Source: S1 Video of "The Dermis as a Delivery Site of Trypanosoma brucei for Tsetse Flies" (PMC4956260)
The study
The authors let tsetse flies (Glossina morsitans morsitans) carrying fluorescent Trypanosoma brucei brucei in their salivary glands bite the ear of anaesthetised C57BL/6 mice, one fly per mouse. They then follow the parasites in the skin, draining lymph nodes and blood using flow cytometry, RNA quantification and microscopy.

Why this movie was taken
It is a direct look at parasites in the skin at the bite site, 90 h after infection. The ear was collected and separated into ventral and dorsal sheets, and a mounted dermal sheet was imaged by confocal microscopy (40x oil objective). The parasites are strain AnTat1.1E expressing the red fluorescent protein DsRed, so red marks the trypanosomes; no host cell or fibre marker is described. There is a single panel. Ten consecutive images were taken in a 14.1 s window (roughly 1.4 s apart) and the authors play them back in 3 s. There is no printed clock or scale bar. The narrow grey-blue strip at the left edge is not explained in the paper.

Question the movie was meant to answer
Do the parasites in the dermis move over these seconds, and if so, in what manner and how far?

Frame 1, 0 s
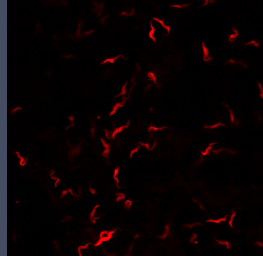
The dermis at this bite site holds dozens of extracellular-looking trypanosomes, each visible because DsRed fills its cell body. Ninety hours earlier a tsetse fly deposited metacyclic parasites here. In other work, these transform into proliferating bloodstream-type forms within days, so this crowd probably includes descendants as well as injected cells, though one image cannot separate the two.

Each trypanosome carries a single flagellum attached along its body, with a free tip at the anterior end. The flagellum normally beats from tip to base, bending and rotating the whole cell and pulling it forward tip-first. Thin, tapering extensions on several cells probably mark that anterior end. Collagen, vessels and host cells surround the parasites but are unlabelled, so the dark spaces need not be empty.

At this instant the parasites are caught in varied postures: some stretched with shallow waves, others S-shaped, sharply bent or curled into rings. They point in many directions, without an obvious common heading. Fainter, blurred cells probably lie above or below the optical section. The bends suggest active flagella, but shape alone cannot prove movement. The next seconds test whether cells merely writhe in place or travel through the matrix. Since the ear has been excised, circulation should not carry them.

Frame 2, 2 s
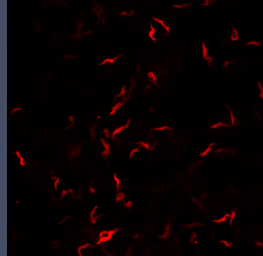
Trypanosomes in the dermis are swimming, but only some of them get anywhere. Several cells have moved forward by roughly a quarter to a third of a body length, including a nearly straight one near the centre, which has slid toward its tapered end, and another that has closed in on a ring-shaped neighbour. This fits tip-first propulsion by the flagellum. Their headings differ and most neighbours stayed put, so drift of the whole sheet cannot explain the movement.

Many others bend without travelling: one parasite curls its end into a loop, a ring-shaped cell partly opens, and another gains a hook at one end. Their flagella are probably beating against matrix or cells that confine them, although frequent reversals could also cancel out progress. In other work the flagellum beats many times per second, so many strokes fall between these frames. A few cells dim or sharpen, probably by moving or rotating through the optical section.

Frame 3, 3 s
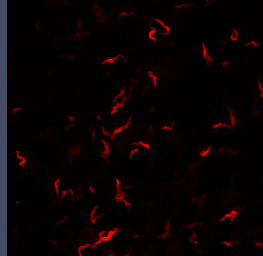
Forward swimming persists in a minority of trypanosomes, so their progress is directed over at least two intervals rather than a single jerk. The nearly straight central cell has advanced another third or so of a body length in the same direction, and its leading end now bends sharply aside, as if steering or meeting an obstacle. The cell closing on its ring-shaped neighbour has also kept its heading, and another near the lower right has slid against a neighbour. If these cells are about 20 µm long, as is typical, that is only a few micrometres per second.

Most others still writhe in place. One ring-shaped parasite has uncoiled into a wavy form, while the cell that was hooking one end has wound it into a tighter loop. Coiling is therefore rapidly reversible, which argues that these are live, flexible cells, not rigid or dying ones. Fibres or cells probably block them, but the matrix is unlabelled.

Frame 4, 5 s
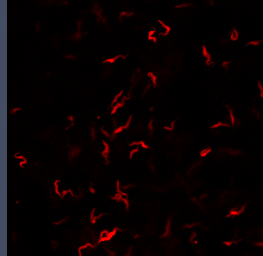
The travelling trypanosomes are still a minority, and one now shows how it can change course. In the central swimmer that had bent its leading end aside, the arm beyond the bend has become longer and brighter while the trailing arm has shortened. The body is thus following its front around a corner, rather than merely flexing. The flagellum probably pulls the flexible cell past an obstacle, though part of the brightening may be the front tilting into focus.

The parasite beside the ring-shaped neighbour has slid further along it, drawing its tail forward, and the one at lower right has advanced about a third of a body length. Both keep their earlier headings.

One parasite at lower left travels the other way round. Over the three intervals so far its broad end has moved about a third of a body length, until it touches a neighbour, while its wavy slender end has been drawn in through a bend that stays put. The whole cell is sliding broad end first. If the slender end carries the flagellar tip, this is backward swimming, known from other work in collagen networks (PMC3499580).

Most others still flex on the spot. The tightly looped cell has folded into a hairpin without leaving its position, probably because unlabelled matrix confines an active flagellum.

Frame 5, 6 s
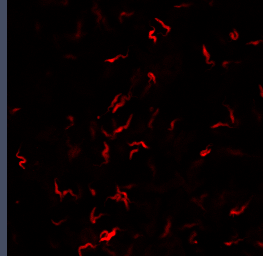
The central swimmer has now carried its body around the corner. The arm behind the bend has almost vanished and the cell lies along its new heading, its thin front already curving again. Its rear has moved up to the bend, so this is real travel, not focus or flexing alone, strengthening the earlier reading.

A slender parasite to its left makes the largest step of this interval. Its front reaches about 0.4 of a body length further on a straight heading, although some of that gain may be the tip rising into focus. Two other travellers hold course: the cell crossing its ring-shaped neighbour has drawn in much of its exposed tail, and the one at lower right has pulled its rear forward while its front reaches further. The lower-left cell continues broad end first alongside its neighbour, now about half a body length from where it began.

Most other trypanosomes keep their bodies in place and move mainly their slender ends, which probably include the free flagellar tip. Several now extend or swing a thin tip sideways, and the hairpin-shaped cell has loosened, with one end projecting. These tips may be probing for gaps in the matrix, but passive sweeping by an ordinary beat would look the same at this frame rate.

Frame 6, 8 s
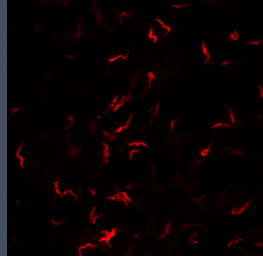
The trypanosomes continue to split between travelling and flexing in place, and one may now be backing up. Near the centre, a slender parasite advances about a third of a body length along its axis, while its rear fades, probably by leaving the optical section. Another, above and to its left, draws its broad rear forward while its thin, bent front holds position, so the body seems to feed into the bend rather than swing.

By contrast, one parasite further right shifts slightly toward its broad end as its thin end curls under. If the thin end is the flagellar tip, this could be a brief reversal, known elsewhere to use base-to-tip waves, or elastic recoil from an obstacle; a single interval cannot decide.

Two folded cells stay put but extend their slender ends, and the S-shaped cell at far left straightens without clear net travel. Confinement therefore limits their progress, probably, more than it stops their flagella.

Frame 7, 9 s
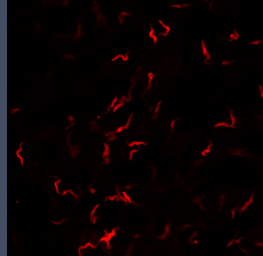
Swimming continues, and two trypanosomes that touched neighbours now pull free, so contact between these cells is not a lasting attachment. At lower left, the parasite that had slid broad end first against a partner now travels the opposite way: its broad end withdraws as its slender end reaches out again through the same bend. A whole cell going out and coming back along one path is hard to explain by elastic unbending. Its propulsion has probably switched direction, perhaps because it met an obstacle, although the beat itself is not resolved. At lower right, another slides toward its tapered end and leaves a smaller neighbour, or an in-focus part of one, behind.

Two parasites in the upper centre pull their broad rears toward bends that stay nearly fixed. Each body thus follows its front through the same turn, probably along a narrow path in the unlabelled matrix.

The folded parasite right of centre unwinds into an S with little net travel, again showing flexibility under confinement. The possible backward swimmer barely advances while its thin end winds into a small loop, so recoil or slow reversal both remain possible. Another near the lower left lengthens its broad arm as its slender arm shrinks, but tilting or unbending could explain that.

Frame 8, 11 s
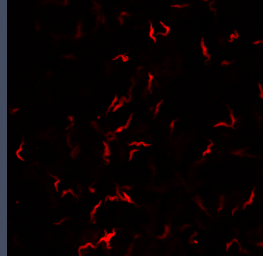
Swimming remains directed in a few trypanosomes while most still change shape in place. The lower-right traveller slides on toward its tapered end, and at lower left the separating cell pushes its thin front further out and draws up its rear, widening the gap from its partner. Near the upper right edge, another draws in and dims its trailing thin end by only about a tenth of a body length, which either sliding or tilting out of focus would produce.

Coils are again being released. Above the centre, a parasite with a looped end straightens and extends a wavy, slender tip. A cell just below the centre lengthens into several shallow bends; its broad end moves out by about a fifth of a body length while its slender end hardly shifts. Since that broad end had been drawn in over the previous seconds, the cell may be starting to back out, or simply stretching.

The lower-left cell with the slender hook again lengthens its broad arm while the hook shrinks into a small loop. Two intervals of the same change make movement toward the broad end more plausible, as does a smaller shift in the earlier candidate further right. Unbending against an obstacle could still produce both, and the flagellar beat direction is unresolved.

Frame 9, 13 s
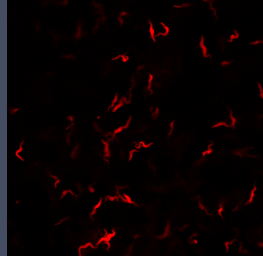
Backing up becomes visible in several trypanosomes at once. Near the centre, one parasite slides along its axis toward a ring-shaped neighbour, undoing part of its own earlier advance the other way, while the ring opens out. The central swimmer that had turned the corner now lets its front withdraw and pushes its rear out, straight on from its new heading rather than back round the corner, though a blurred cell beneath could add to that end. The slender cell to its left, until now a steady traveller, also retreats, shortening and dimming as if it tilts. These cells move in different directions, so the sheet itself is not shifting.

Others keep their courses: the lower-right traveller slides further toward its tapered end, and at lower left the separating cell draws its rear closer to its bend.

The cell just below the centre, which had stretched into shallow bends, now gathers its slender end into tight waves while its broad end creeps outward. Its slender part may be buckling against something unlabelled or being pulled back.

The two earlier candidates again shift slightly toward their broad ends as their terminal loops open. Repeated same-direction steps favour slow reversal, which other work finds when obstacles are packed as closely as collagen (PMC3499580), but release of stored bending remains possible. At lower right another parasite brightens, probably by moving into the optical section.

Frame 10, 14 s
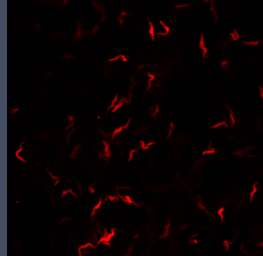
The dermal trypanosomes finish the sequence as they began it: alive and active, with only a minority covering distance. The lower-right traveller slides on. Near the upper right edge, a parasite pushes its thinner end out by about a third of a body length. This mainly returns it to its starting place after it had withdrawn over the preceding seconds, and some of the gain may be tilting back into focus. Its neighbour meanwhile has curled into a tight coil without leaving its place. At lower left, the separating cell again feeds its rear through its bend.

Backing up continues. The near-centre parasite is now almost back at its first position, and the central swimmer's rear reaches further out as its front withdraws, a total of about a third of a body length. The cell below the centre stays strongly folded, but its slender end has been drawn in and its broad end has shifted out again. Backward displacement of whole cells is therefore shown; whether the flagellar wave also reverses is not, because the beat is too fast for these frames.

Across these 14 s, parasites move by short, individually directed advances, many of them later undone, amid repeated bending and coiling. Their unlabelled surroundings probably limit progress, but this movie cannot show whether any cells reach a vessel.

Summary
Trypanosomes at this bite site are alive and powered by their own flagella, which bend each cell and, in a minority, pull it through the excised dermis. At 0 s they lie in stretched, bent and coiled postures with no common heading.

From 0 to 6 s several swim along their own axes. The central swimmer advances about a body length and follows its front round a sharp corner. A slender cell to its left advances most of a body length by 8 s. Neither keeps its course: both pause, then back up by about a third of a body length from 11 to 14 s. The lower-right traveller alone clearly keeps going, past a neighbour, throughout.

At least seven others or former travellers shuttle, moving one way along their axis and then back. Most of the rest writhe, coil and uncoil in place, probably because unlabelled matrix or cells confine them. Cells that appear or brighten late, as at 13 and 14 s, probably moved into the optical section.

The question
The movie answers that parasites move, clearly, and in what manner and how far, partly. Individual headings and neighbours that stay put (0, 3 and 8 s) rule out drift of the sheet. Movement combines flexing in place, directed advances and back-and-forth shifts, so net travel is much smaller than the activity.

Most cells gain less than a body length. The lower-right traveller gains roughly one and a half to two (0, 3, 8, 11 and 14 s), although overlap with its neighbour makes its identity slightly uncertain. At a typical length of 20 µm, that is about 2–3 µm per second; there is no scale bar. In other work, bloodstream forms reach about 20 µm per second in culture medium (PMC3499580), so dermal progress is probably slowed, though excision may contribute. Beat direction, movement in depth, longer-range dispersal and entry into vessels remain unresolved.

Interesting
1. Reversal along the same path. A lower-left parasite slides about half a body length broad end first by 6 s, then returns slender end first through the same fixed bend by 14 s. A near-centre cell goes out by about a quarter of a body length by 8–9 s and is almost back at 14 s. Another, in the upper right, moves toward its broad end from 5 to 14 s, with its thin end following. Both ends of each cell move, which unbending would not give. In other work, about half the persistent swimmers in collagen networks or closely spaced pillars move backward, and those filmed between pillars do so by reversing the beat; the authors read this as an escape from trapping (PMC3499580). Confidence: high for backward displacement, moderate for reversed beating. Test: high-speed imaging with a flagellar marker.

2. One steady traveller beside cells that shuttle and cells that never leave. Local matrix could trap them, or parasites could differ in developmental state. Confidence: high for the pattern, low for the cause. Test: image collagen by second-harmonic generation, use a PAD1 reporter for stumpy forms, and track intact ears for longer.

3. A tangled group at lower left keeps its place while its ring opens and its projections move. It could be entangled cells sharing a pocket or a late division stage. Confidence: low. Test: fast z-stacks with nuclear, kinetoplast and membrane labels.

